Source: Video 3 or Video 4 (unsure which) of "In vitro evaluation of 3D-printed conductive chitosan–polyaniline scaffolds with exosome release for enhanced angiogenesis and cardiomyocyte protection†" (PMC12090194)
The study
The authors 3D-print chitosan (CS) scaffolds with or without the conductive polymer polyaniline (PANI) and with or without exosomes (EXOs) from bone marrow mesenchymal stem cells. They test how these materials affect HL-1 cells, a mouse cardiomyocyte line, and human endothelial cells in culture.

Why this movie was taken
It is part of the comparison of calcium activity in HL-1 cells on conductive and non-conductive scaffolds. Cells were grown on the scaffold to about 95% confluency, loaded for 1 h at 37 °C with the calcium-sensitive dye Fluo-8 (green, brighter when intracellular calcium rises), and imaged by confocal microscopy. Single panel. The green signal matches the calcium videos, but the file has no descriptive caption or label, so it is unsure whether the scaffold is conductive CS–PANI–EXOs (Video 3) or non-conductive CS–EXOs (Video 4). Frame interval, duration and scale are not given; no clock or scale bar is visible in the frames supplied.

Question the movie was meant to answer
Does the Fluo-8 signal in HL-1 cells on this scaffold change over time, and if so, in which cells, how strongly and with what timing?

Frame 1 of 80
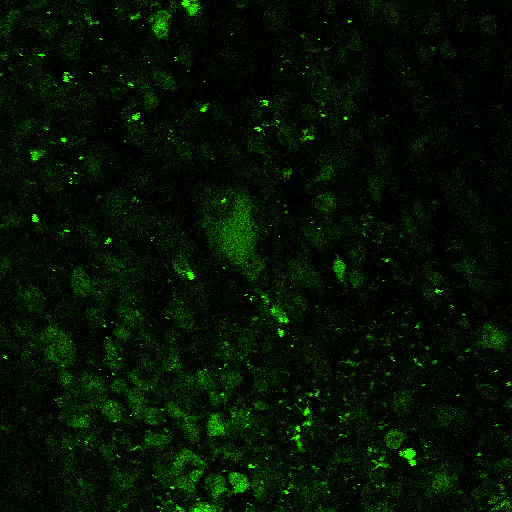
HL-1 cells are a mouse atrial cardiomyocyte line that can fire spontaneously. In these cells, as in other cardiomyocytes, depolarisation opens L-type channels, and the entering calcium triggers ryanodine receptors to release more from the sarcoplasmic reticulum. SERCA and the sodium–calcium exchanger then clear it, so each beat is a brief cytosolic transient. Gap junctions can carry excitation between neighbours, so a well-coupled layer should flash nearly together or as a wave, while poorly coupled cells should flash separately. Whether a conductive scaffold improves that coupling is the study's question, though this file's scaffold type is uncertain.

At this instant most cells hold a weak Fluo-8 signal, consistent with low resting calcium. The clearest group is a crowded patch of rounded to polygonal cells in the lower left, where a few cells outshine their neighbours. Fluo-8 is not ratiometric, so that difference could be higher calcium, better dye loading or a better focal position; only change over time can separate these. The small, intense specks are probably dye aggregates, debris or dying cells with lost calcium control, and the large diffuse central body may be an out-of-focus cell cluster or stained scaffold. No synchronous activation is evident, but one frame cannot show whether the cells are quiescent or between beats.

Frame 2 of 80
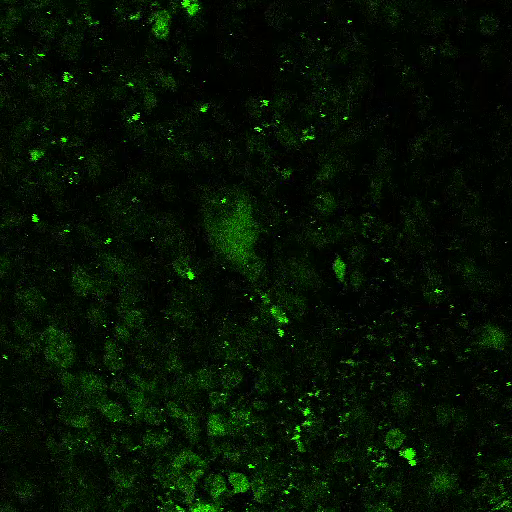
The HL-1 cells start no calcium transient over this interval and instead lose a little Fluo-8 signal, as if cytosolic calcium were still being cleared from a release before the movie began. The loss is small, about 7% in the typical cell of those with clear signal, and up to a fifth in the compact bright cell at the patch's right side. It falls in about three-quarters of those cells while the intense specks hold steady, so scan noise or a change in illumination is a poor explanation. Slow clearance by SERCA and the sodium–calcium exchanger is the likely cause, though no release has yet been seen.

The ranking of bright and dim neighbours in the lower-left patch is kept, which slightly favours a steady cause for the differences, such as more dye, better focus or a raised resting calcium level. The frame interval is unknown, so the speed of this decline cannot be given. The specks' steadiness is as expected of dye aggregates or debris, although dying cells with sustained high calcium could look the same.

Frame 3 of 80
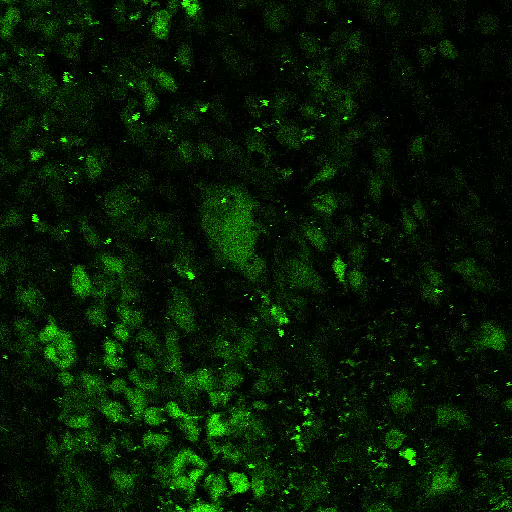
The HL-1 cells have activated together: within one frame interval, Fluo-8 roughly doubles in the typical responding cell, reporting a near-synchronous increase in cytosolic calcium. It is strongest in the crowded lower-left patch, where cells barely visible before now stand out, but scattered cells on every side of the field brighten too, including a sparse group at the lower right. The intense specks scarcely change and one ring-like rounded cell near the lower right changes little, which argues against a simple gain or illumination shift. That cell may be uncoupled or unhealthy. The small spindle-shaped cell right of centre does respond, rising by about a third from a bright baseline.

The likely cause is an action potential spreading through gap junctions, with L-type entry triggering sarcoplasmic reticulum release. A shared external trigger is also possible, and any wavefront is too fast to resolve here. The already brighter patch cells rise further, so their earlier signal was not a transient peak. The large central body also brightens by more than a quarter, favouring an out-of-focus cell cluster over stained scaffold.

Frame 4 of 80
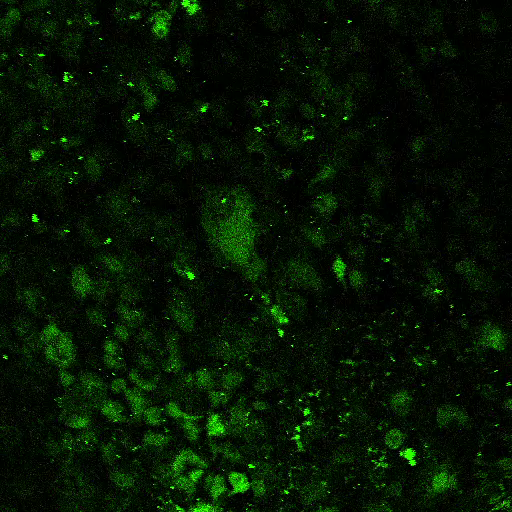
The HL-1 cells are now clearing the calcium released in the shared activation: Fluo-8 falls in all clearly responding cells, both across the crowded lower-left patch and in scattered cells toward the top and right. The intense specks keep their signal, so a drop in illumination or focus is unlikely. This rise and fall makes a transient the best reading and argues against lasting calcium overload.

SERCA probably returns most of the calcium to the sarcoplasmic reticulum while the sodium–calcium exchanger exports the rest. Recovery is uneven. The paired cells at the patch's left edge lose over half of their rise in this one interval, whereas the compact bright cell, one bright rounded cell at the patch's lower edge and the sparse lower-right cells lose much less, which could reflect slower removal or heavier dye buffering. The spindle-shaped cell has begun to decline too. The large central body gives back about half of its rise, which supports its identity as an out-of-focus responding cluster. Without the frame interval, neither decay time nor true peak can be determined.

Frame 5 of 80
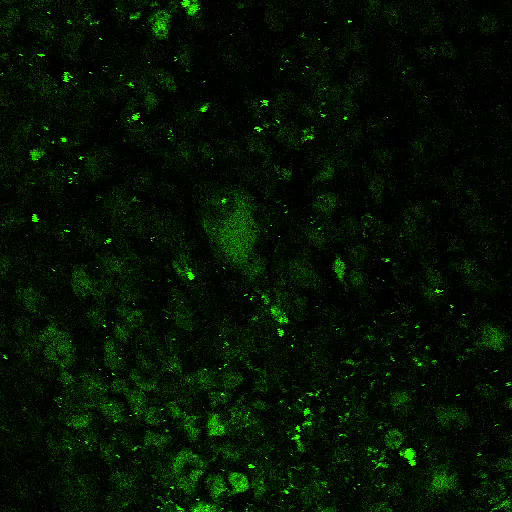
The HL-1 cells are still clearing calcium from the shared activation, and no cell visibly starts a new transient. Fluo-8 falls further through most of the crowded lower-left patch, where the paired cells at its left edge and the elongated cells in its interior fade together, and in faint cells toward the top. The signal rose within one interval but has fallen over at least two. That asymmetry fits cardiomyocyte calcium handling: channels release calcium quickly down its gradient, while SERCA and the exchanger remove it more slowly. Calcium binding to Fluo-8 itself may prolong the decay.

The compact bright cell at the patch's right side and the brightest rounded cell at its lower edge have now also given back about two-thirds of their rise, but the paired cells have given back nearly all of theirs. These brighter cells therefore clear calcium, only more slowly, and heavier dye loading or weaker removal could both explain that. The large central body is back near its level before the beat, so its rise and fall follow those of its neighbours at smaller relative size, as expected of living cells seen out of focus.

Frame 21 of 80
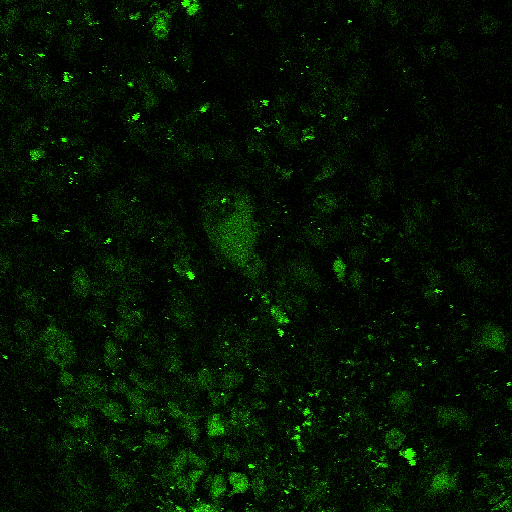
The HL-1 layer is beating rhythmically, but a small outlying group has dropped beats. Since the first activation most cells have fired together four more times, at every fourth frame, and are now late in recovery at the level of the earlier transient. Each release rises within one frame interval and fades until the next. Recurrence fits spontaneous pacemaking, probably aided by sodium–calcium exchange, with gap junctions recruiting neighbours, though external pacing cannot be excluded.

The sparse lower-right cells fired in the first activation, stayed silent through the next two beats while their calcium kept falling, then rejoined in step. A cell just above them rose only partly during the missed beats. Excitation probably failed to reach this group across the poorly responding, debris-strewn strip beside it, although loss of excitability in these cells is also possible. Their first beat back was among their largest; in other cardiomyocytes release likewise grows after rest, attributed to recovery of ryanodine receptor release (PMC3563653).

In the patch, SERCA and the exchanger keep pace with release. The compact bright cell and the lower-edge cells follow every beat, and the central body does so weakly.

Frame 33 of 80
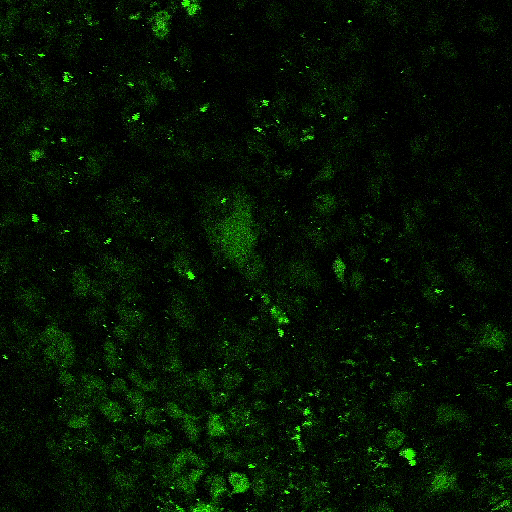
The HL-1 layer keeps beating steadily: its cells have just completed another shared release and are again late in calcium clearance, with Fluo-8 in the lower-left patch close to its level at frame 21. Three beats have passed since then, each four frames after the last. In each, the paired cells at the patch's left edge, its interior cells and scattered cells across the field rise within one frame interval, then fall until the next. This is a regular period, as expected of a stable pacemaker or an unseen external one, although a rhythm faster than the frame rate could masquerade as it.

The sparse lower-right cells, which had dropped two beats earlier, followed all three, so conduction into that group, or its excitability, has recovered for now. Similar signal at the same recovery stage suggests that SERCA and the exchanger balance each beat's release and entry, without obvious calcium overload or dye loss. The rounded cell at the patch's lower edge also follows each beat, from a brighter baseline and with slower clearance than the paired cells.

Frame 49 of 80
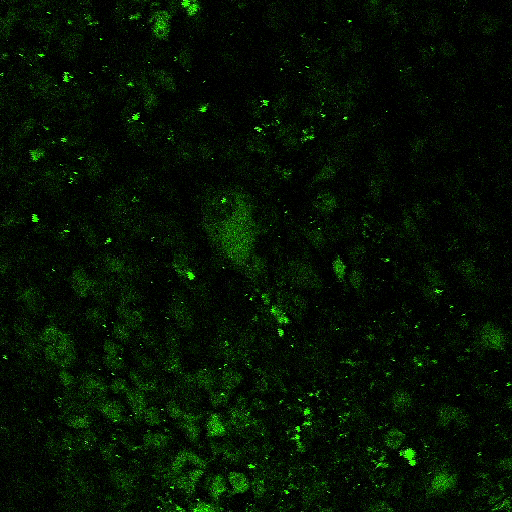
The HL-1 layer keeps its shared rhythm through four more beats and is again late in calcium clearance, but one rounded cell at the patch's lower edge has had a prolonged calcium elevation. That cell had followed the earlier beats. At the first of these four it rose with its neighbours but did not relax; its Fluo-8 climbed to a plateau spanning the next two beats, partly beyond the display range, then fell over about six frames. It gave no visible rise as its neighbours fired the fourth time, and is now dimmer than at frame 33.

A dye or focus difference cannot easily explain this timing. The onset on a normal beat suggests that release was not terminated or removal faltered, for example by a prolonged depolarisation, continuing store release or brief membrane leak. The missing response could mean depleted stores or lost excitability. An independent rhythm is not needed. Its neighbours' transients continued unchanged, so the elevation did not visibly spread.

Elsewhere the paired cells, interior cells and lower-right group respond every four frames with similar recovery levels, so removal still balances release and entry.

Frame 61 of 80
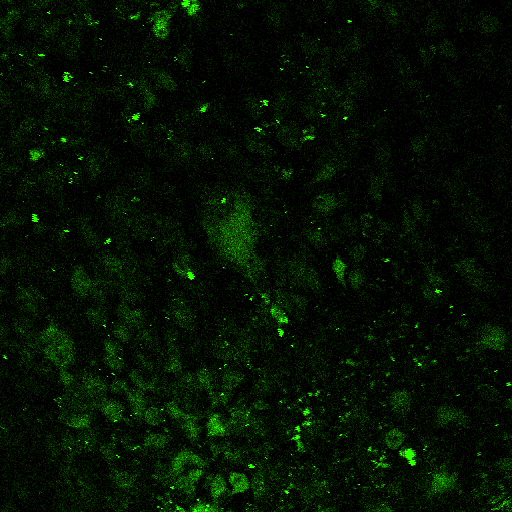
The HL-1 layer is still firing as a group and sits late in calcium clearance again, much as at frame 49. In each of the three latest beats Fluo-8 reaches its lowest level, rises within one frame interval in the paired cells at the patch's left edge, its interior cells and faint cells across the field, then falls over the following frames. The four-frame spacing is unbroken in the patch, and similar recovery levels argue against progressive calcium loading or substantial bleaching.

The lower-right group is less secure. Its lowest, star-shaped cell stayed silent in the second of these beats while two cells nearer the middle of the group fired, and it returned strongly in the third. The point of failure can therefore differ between cells, as expected where weakly coupled cells pass excitation along or sit close to threshold.

The lower-edge cell that had the prolonged elevation now fires in step again, but its rises are about half their former size, consistent with stores still refilling or partial injury. None of this can credit conductive PANI: the scaffold's identity is uncertain and there is no matched control here.

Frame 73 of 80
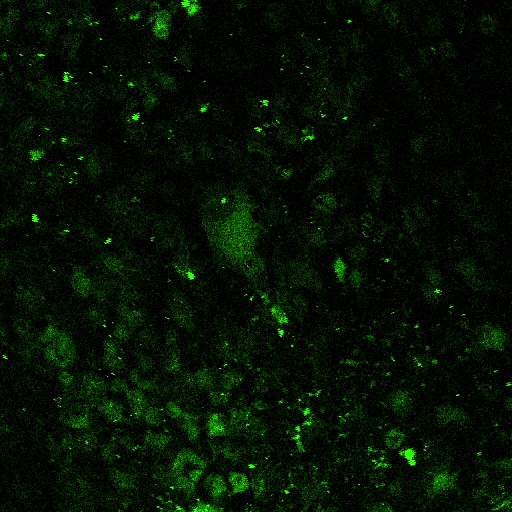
The HL-1 layer has kept its shared beat and its cells are again late in calcium clearance. In each of the three beats since frame 61, Fluo-8 rises within one frame interval in the paired cells at the patch's left edge, its interior cells and faint cells across the field, on the same four-frame spacing and with similar recovery levels.

The sparse lower-right group again missed one beat, the middle of these three: all its responding cells stayed silent and kept losing calcium, then fired together at the next beat, more strongly than usual. They never fire between beats, so they depend on the shared trigger rather than pacing themselves. The ring-like rounded cell beside them stays nearly steady throughout, so it is probably uncoupled or unhealthy.

The decay is front-loaded: most of the signal goes in the first interval after the peak, less in the next, and some dimming continues until just before the following upstroke. This fits SERCA and the exchanger slowing as cytosolic calcium falls, though dye kinetics may contribute. With no resolved flat rest phase, the trough may not be the true resting level.

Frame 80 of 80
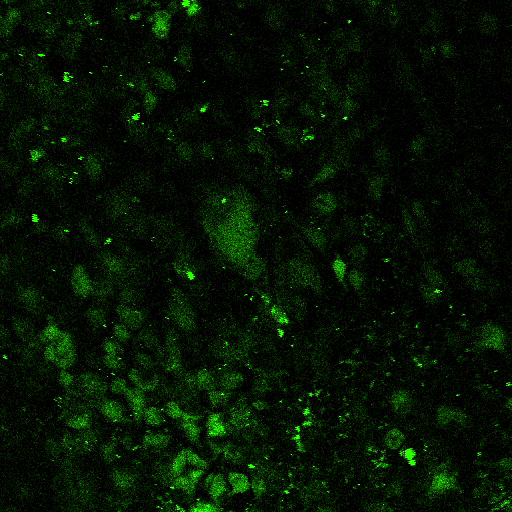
The HL-1 layer has fired together twice more and ends the movie early in calcium clearance. Fluo-8 reaches its minimum, jumps within one frame interval in the paired cells at the patch's left edge, its interior cells and scattered cells across the field, then drops sharply in the next. These cells are brighter than at frame 73 because they are one interval past the peak rather than two. At this same stage one beat earlier their signal was similar, so resting calcium is not climbing.

The upstroke falls exactly four frames after the last and keeps the spacing since frame 3, so release, store refilling and recruitment appear stable to the end in the patch. The lower-right group followed both of these beats, showing that its earlier failures were intermittent and reversible. The lower-edge cell that had the prolonged elevation still fires in step. The spindle-shaped cell right of centre brightens with each beat as well. Calcium clearly cycles in most visible cells, but beat rate, conduction speed and the scaffold's contribution remain undetermined.

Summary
The HL-1 cells behaved as a rhythmically activated layer. Fluo-8 reported 20 shared calcium transients, peaking at frames 3, 7, 11 and every fourth frame to 79, with no missed or extra beat in the lower-left patch. Calcium rose within one frame interval, fell most steeply in the next and kept falling until the following upstroke. Known cardiomyocyte physiology explains this shape: L-type entry triggers sarcoplasmic reticulum release, then SERCA and sodium–calcium exchange clear calcium more slowly. Release and removal stayed balanced, without evident overload or run-down. Two departures stand out. A sparse lower-right group missed the beats at frames 7, 11 and 67, and its lowest cell also that at 55. One cell at the patch's lower edge held a prolonged elevation from frame 35 to about 46. Times exist only as frame numbers, so the beat rate is unknown.

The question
The movie largely answers the question for this field. Fluo-8 changes in most visible cells, in step every four frames. From trough to peak it rises by about 130% in the paired cells, 90% in the compact bright cell, 50% in the spindle-shaped cell and 30% in the large central body, which therefore probably is an out-of-focus responding cluster. The ring-like cell near the lower right changes by only about 5%. Clearance differs between cells: two intervals after the peak about 9% of the rise remains in the paired cells but 27% in the compact cell. These are relative display values, and one-interval sampling may miss peaks. Beat rate, decay time and conduction delay cannot be given. With the scaffold uncertain and no matched control, any PANI effect is untested.

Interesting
First, the patch's rhythm shows no visible drift: its rise varies by only about 4% between beats. Single sinoatrial node cells elsewhere vary their cycle by about 5% (PMC3695077), and the paper's other Fluo-8 recording beats at irregular intervals of three to six frames. External pacing is therefore a serious possibility, alongside a very stable pacemaker, a fixed re-entrant circuit or aliasing of a faster rhythm. Acquisition metadata, faster imaging and recording with any stimulator off would separate these.

Second, the lower-right cells fail and recover without firing between beats, and respond more strongly after a pause. A debris-strewn, poorly responding strip separates them from the patch, so intermittent conduction block is likely, with moderate confidence; cells close to threshold would look similar. Fast mapping, connexin-43 staining and a gap-junction blocker would test it. Whether a conductive scaffold reduces such failures is what a labelled pair of movies could show.

Third, the lower-edge cell's elevation began on a normal beat, outlasted two more, and left it unresponsive to one beat and then firing at about half size before growing again. Failed release termination, a prolonged depolarisation or brief membrane injury could each explain it. Confidence in the event is high, in its cause low; one cell is one case. Voltage dye with calcium imaging and a viability dye would test it.

Fourth, calcium cycles without measurable motion: steady specks lying in the patch move by less than about one-hundredth of a cell width between trough and peak. Contraction could be weak or restrained, or the specks may sit on scaffold rather than cells. Brightfield tracking of the same cells would decide.

